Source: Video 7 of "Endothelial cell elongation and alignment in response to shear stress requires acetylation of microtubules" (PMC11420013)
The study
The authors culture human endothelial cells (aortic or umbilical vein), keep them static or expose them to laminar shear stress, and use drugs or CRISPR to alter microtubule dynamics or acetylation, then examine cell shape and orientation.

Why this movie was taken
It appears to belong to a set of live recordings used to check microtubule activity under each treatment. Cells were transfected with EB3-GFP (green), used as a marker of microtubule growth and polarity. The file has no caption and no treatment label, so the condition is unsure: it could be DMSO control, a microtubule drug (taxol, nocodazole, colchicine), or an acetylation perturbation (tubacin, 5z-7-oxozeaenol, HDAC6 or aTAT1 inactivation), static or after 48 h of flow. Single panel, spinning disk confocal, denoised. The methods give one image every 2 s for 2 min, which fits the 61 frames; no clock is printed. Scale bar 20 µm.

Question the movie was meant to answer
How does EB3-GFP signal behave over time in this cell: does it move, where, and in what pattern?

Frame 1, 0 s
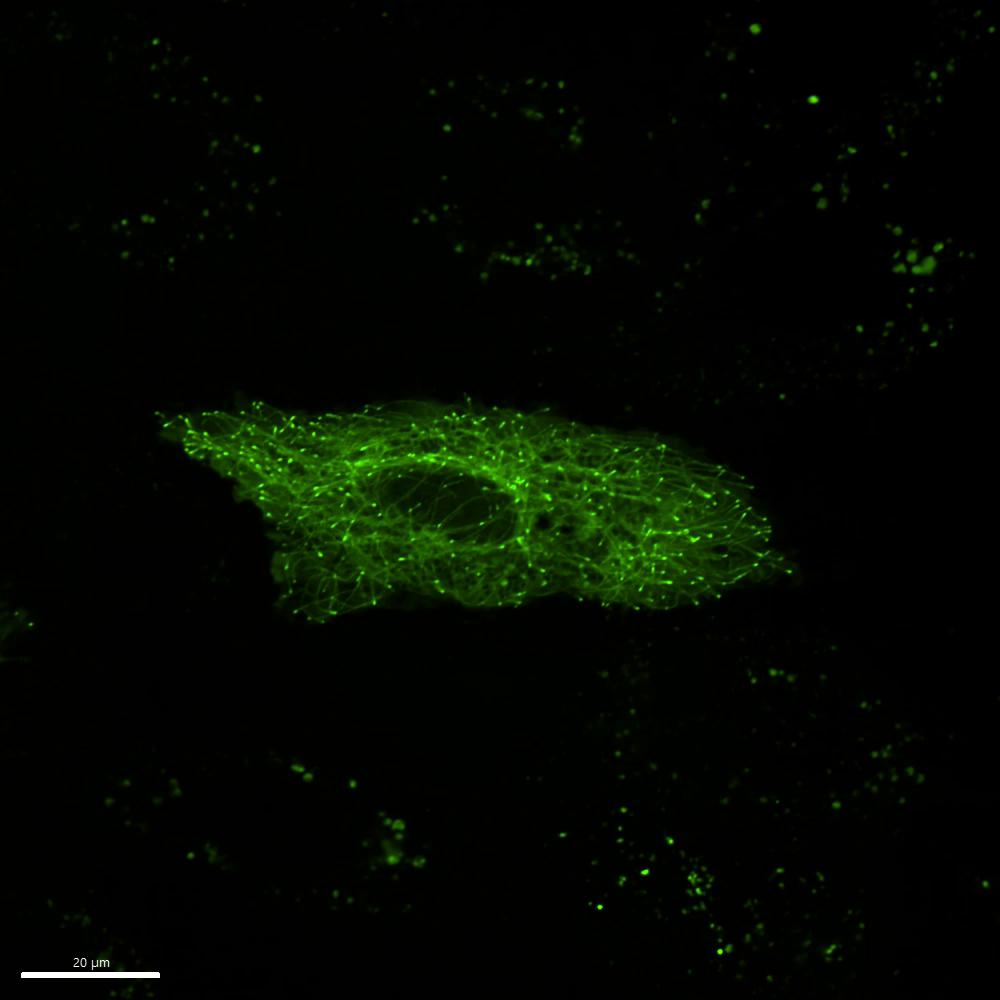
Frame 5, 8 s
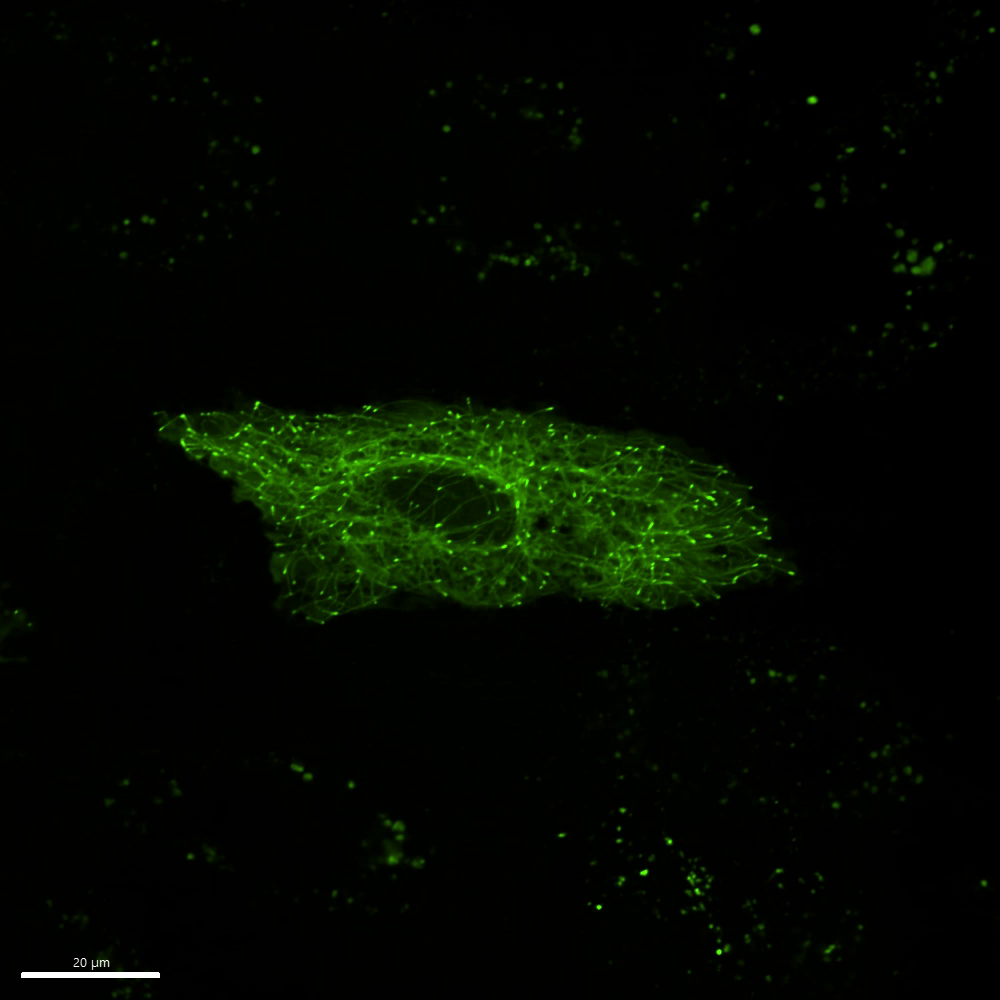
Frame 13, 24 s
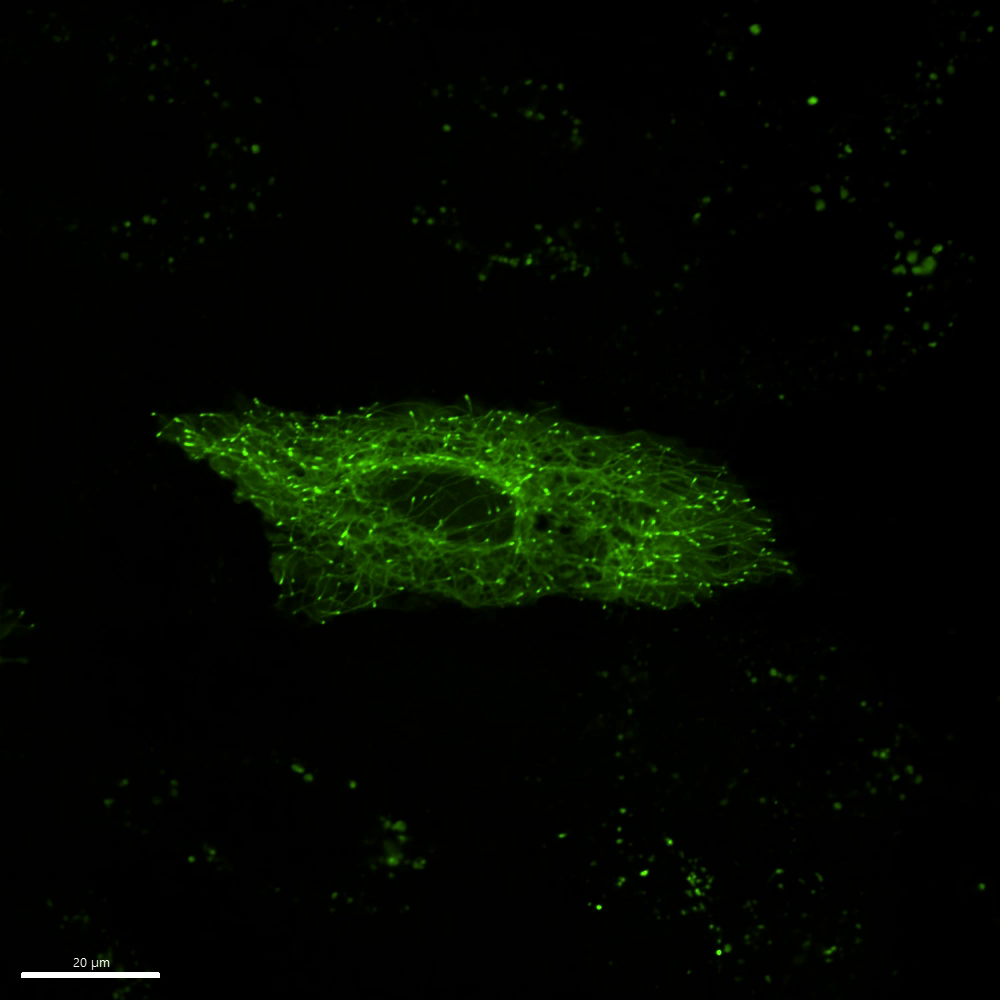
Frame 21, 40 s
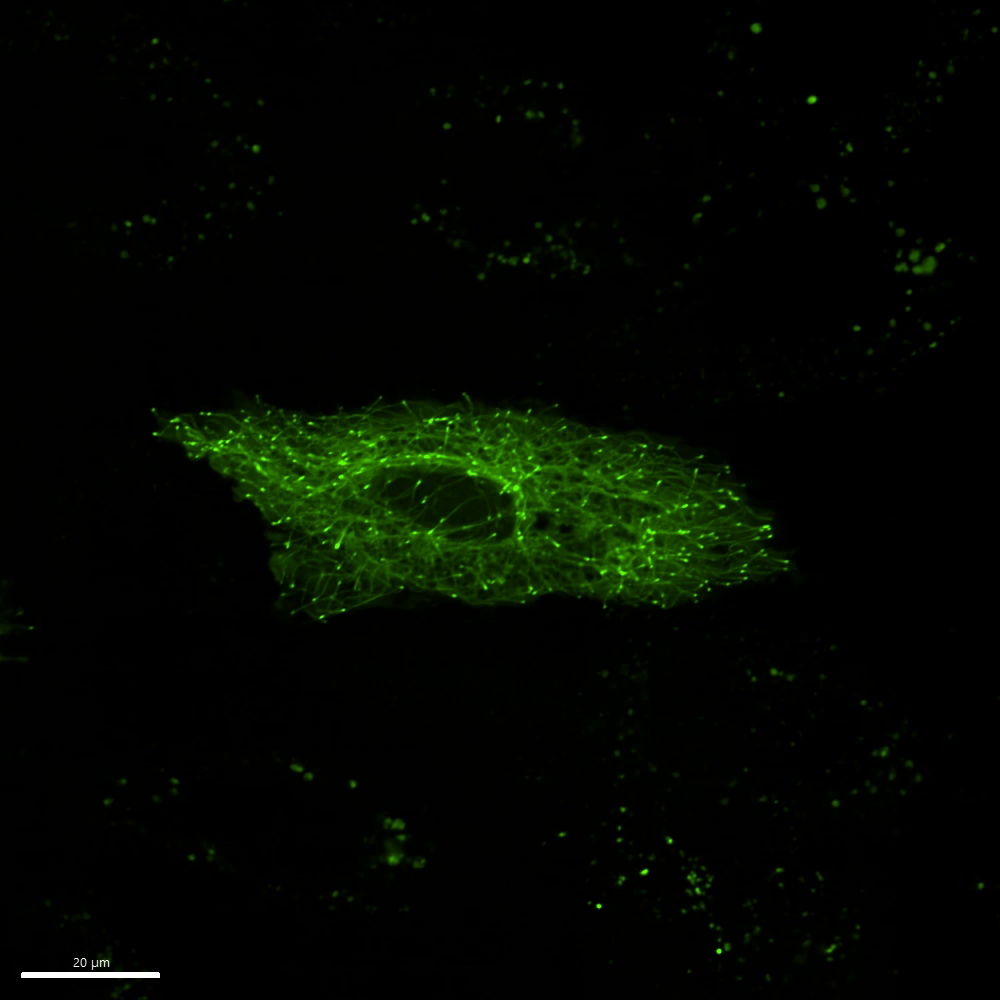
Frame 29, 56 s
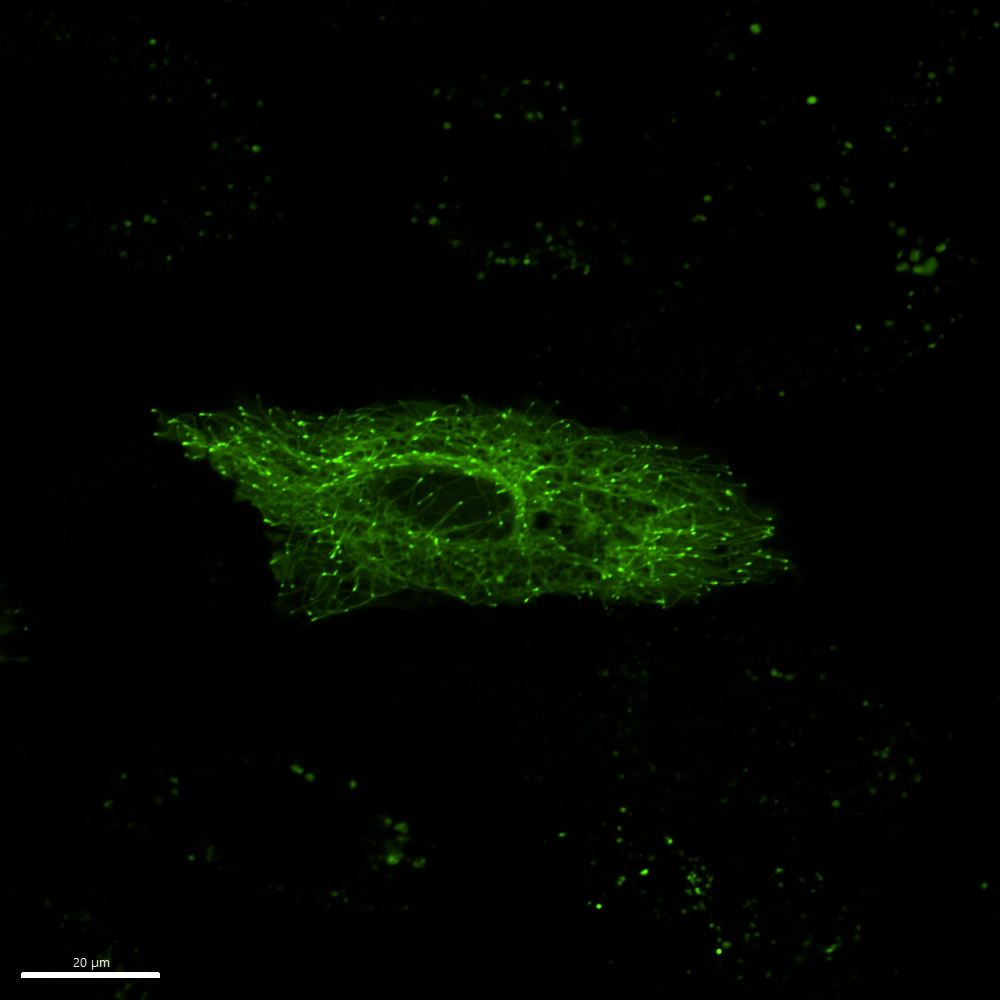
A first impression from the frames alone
EB3 caps stay bright and compact on ends that hardly grow, so cap signal seems uncoupled from growth rate. Seen: many margin ends keep a bright match-head cap for tens of seconds while moving less than about half a micrometre per interval. Established: EB proteins read a short-lived nucleotide or conformational state of the lattice, so a slow end should carry a small, weak cap. Using the roughly 2 s site lifetime and 0.05 µm/s creep already cited in the notes, the cap should be only about 0.1 µm long and dim compared with a fast control comet. Inference: either the EB-binding state lives longer at these ends, tubulin exchanges without net growth, or EB3 overexpression fills the few sites and prolongs them. The first two would mean that drug-damped ends are held in a cap-rich state rather than simply slowed, which could explain why the array survives.

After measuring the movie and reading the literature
Some nocodazole-slowed microtubule ends keep bright EB3 caps
In one endothelial cell under flow with low-dose nocodazole, 36 of 206 isolated microtubule ends followed for at least 20 seconds stayed within half a micrometre yet kept a bright spot of the growth marker EB3, whose brightness depended only weakly on growth speed; the cause is untested.

What could not be tested comes first. There is no FRAP, no labelled tubulin, no linear raw data and no matching of EB3 expression, so nothing here establishes why caps persist. Each condition is a single cell.

The outline of this cell matches the nocodazole-under-flow panel of Fig S1D and the labelled composite video: 100 nM nocodazole, described by the authors as pulsatile, reduced EB3 movement.

The sight itself is real. Spots move at a median 0.046 µm/s against 0.335 in the flow control. Of 206 isolated ends followed for at least 20 s, 36 stayed within 0.5 µm. Of 322 isolated ends, 100 had almost no net speed but carried a spot far above the shaft (69 against 14). That second count is an upper estimate: at least two of ten kymographs chosen from the longest were crossings of different ends, while several others show one cap hovering for a minute or more. The static nocodazole cell has the same behaviour (177 of 966 tracked spots confined), the control little (6 of 200).

Does the cap ignore growth rate? In this cell, nearly. Cap signal falls only from 63 to 52 between about 0.1 and zero µm/s, retreating ends are not dimmer, and a stricter subset gives a slope indistinguishable from zero. A simple ageing cap given the measured jitter should fall to 13%. These results favour the first reader.

Others do not. The other three cells measured, including static nocodazole, show clear coupling, and within tracks brightness here follows the latest step weakly (r 0.10±0.02), though fitting error may add to that. A rerun with a lower threshold gave a steeper fall, 55 to 33; since it added no dim tracks, it shows that the estimate is unstable, not that selection explains it. A floor at zero speed is measured in taxol too; in the control it is only extrapolated, from partly saturated comets. Blur sets the compact shape, at about 0.6 µm, so compactness is not evidence.

In print, PMC8606533 already reports EB comets on nearly stationary ends at higher nocodazole, data not shown, and weaker length-speed coupling at lower doses. What remains is the measured persistence and cap-speed relation at 100 nM in endothelium. A U2OS study at this dose found short comet lifetimes, and KIF21B pauses lose EB3, so long persistence is not inevitable.

Verdict: slow, bright caps confirmed; near-flat dependence on speed in one of four cells; a drug-held cap-rich state possible (about 17%), and its role in survival of the array untested.

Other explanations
These may act together; percentages are chances of a substantial contribution.
1. Hidden growth with no net advance (sub-2-s fluctuation, growth against retrograde flow or the edge): 40%. For: axial jitter exceeds lateral, 0.139 v 0.075 µm at 0.07-0.12 and 0.090 v 0.072 at v≈0; some caps drift back while bright. Against: the stricter subset has no axial excess at v≈0 (0.097 v 0.095, n=47), and the simulated jitter gives too little cap. Retrograde flow not measured.
2. EB3 overexpression, saturation, or free EB3 released from shortened comets: 30%. For: lattice labelling plain in V7 and V3. Against: tip still far above shaft (69 v 14). Expression unmatched, so untested.
3. Drug-held long-lived EB-binding state or open tip: 15-20%. For: the model gap, and flat V7. Against: V3 coupled; taxol floor; unchanged EB3 decoration time inferred at 30-50 nM in other cells.
4. Processing (AI denoise, 8-bit display, unknown gamma) makes much of the floor: 25%. Untested; same processing is described for all movies.
5. Tracker switches between crossing ends counted as slow ends: contributes for some (at least 2 of 10 kymographs), not all.
6. Autofluorescent vesicles: below 5% for margin ends, which sit on shafts and wander with them, though puncta occur in neighbours.

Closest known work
Nearest, PMC8606533 (opened): EB-3-TagRFP in HT1080/U-118. At 30-50 nM nocodazole speed falls 329 to 236 nm/s, comet length 1252 to 525 nm, length-velocity correlation weakens (R 0.27 v 0.47), decoration time judged unchanged. 'EB comets were also found at higher nocodazole concentration, but MTs were nearly stationary' (data not shown); 100 nM excluded because comets shrank. Same: EB3 on near-stationary nocodazole ends and weakened coupling. Left as new: measured persistence times and cap signal against speed at 100 nM, in endothelial cells, in two cells.
PMC8657032 (opened): 100 nM nocodazole, U2OS EB1-GFP; 0.68 to 0.32 µm/s, 28% of comet life paused, but lifetime falls to 3.3 s, unlike here.
PMC5383399 (opened): KIF21B pauses in vitro identified by loss of EB3 signal. Opposite cap outcome.
PMC3672205 (opened): HUVEC; VEGF slows growth yet lengthens EB1 comets 40%. A precedent for comet size not following growth.
PMC4829430 (opened): in vitro, Mal3 signal at washout modelled as proportional to growth speed.
PMC6398475 (opened): EB signals correlate with assembly rate in vitro (abstract).
PMC6742484, PMC10883673 (abstracts only): EB1 binding to open or edge tip structures.

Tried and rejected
Drift, bleaching, duplicate frames and saturation as causes in V7. A first low-threshold tracker followed shafts and was replaced. A check returned nothing; rerun as a check. LoG contrast over all spots mixes in crossings, so isolated-end profiles were used. Static V5 ends (n=5) discarded: a second object lies behind the tip. I first read the threshold-12 rerun as proof of bright-cap selection; withdrawn, because it added no low-contrast tracks and used different links and a subsample. Absolute brightness across movies not compared. Puncta outside the cell jitter by a median 0.067 µm, close to lateral jitter of ends.

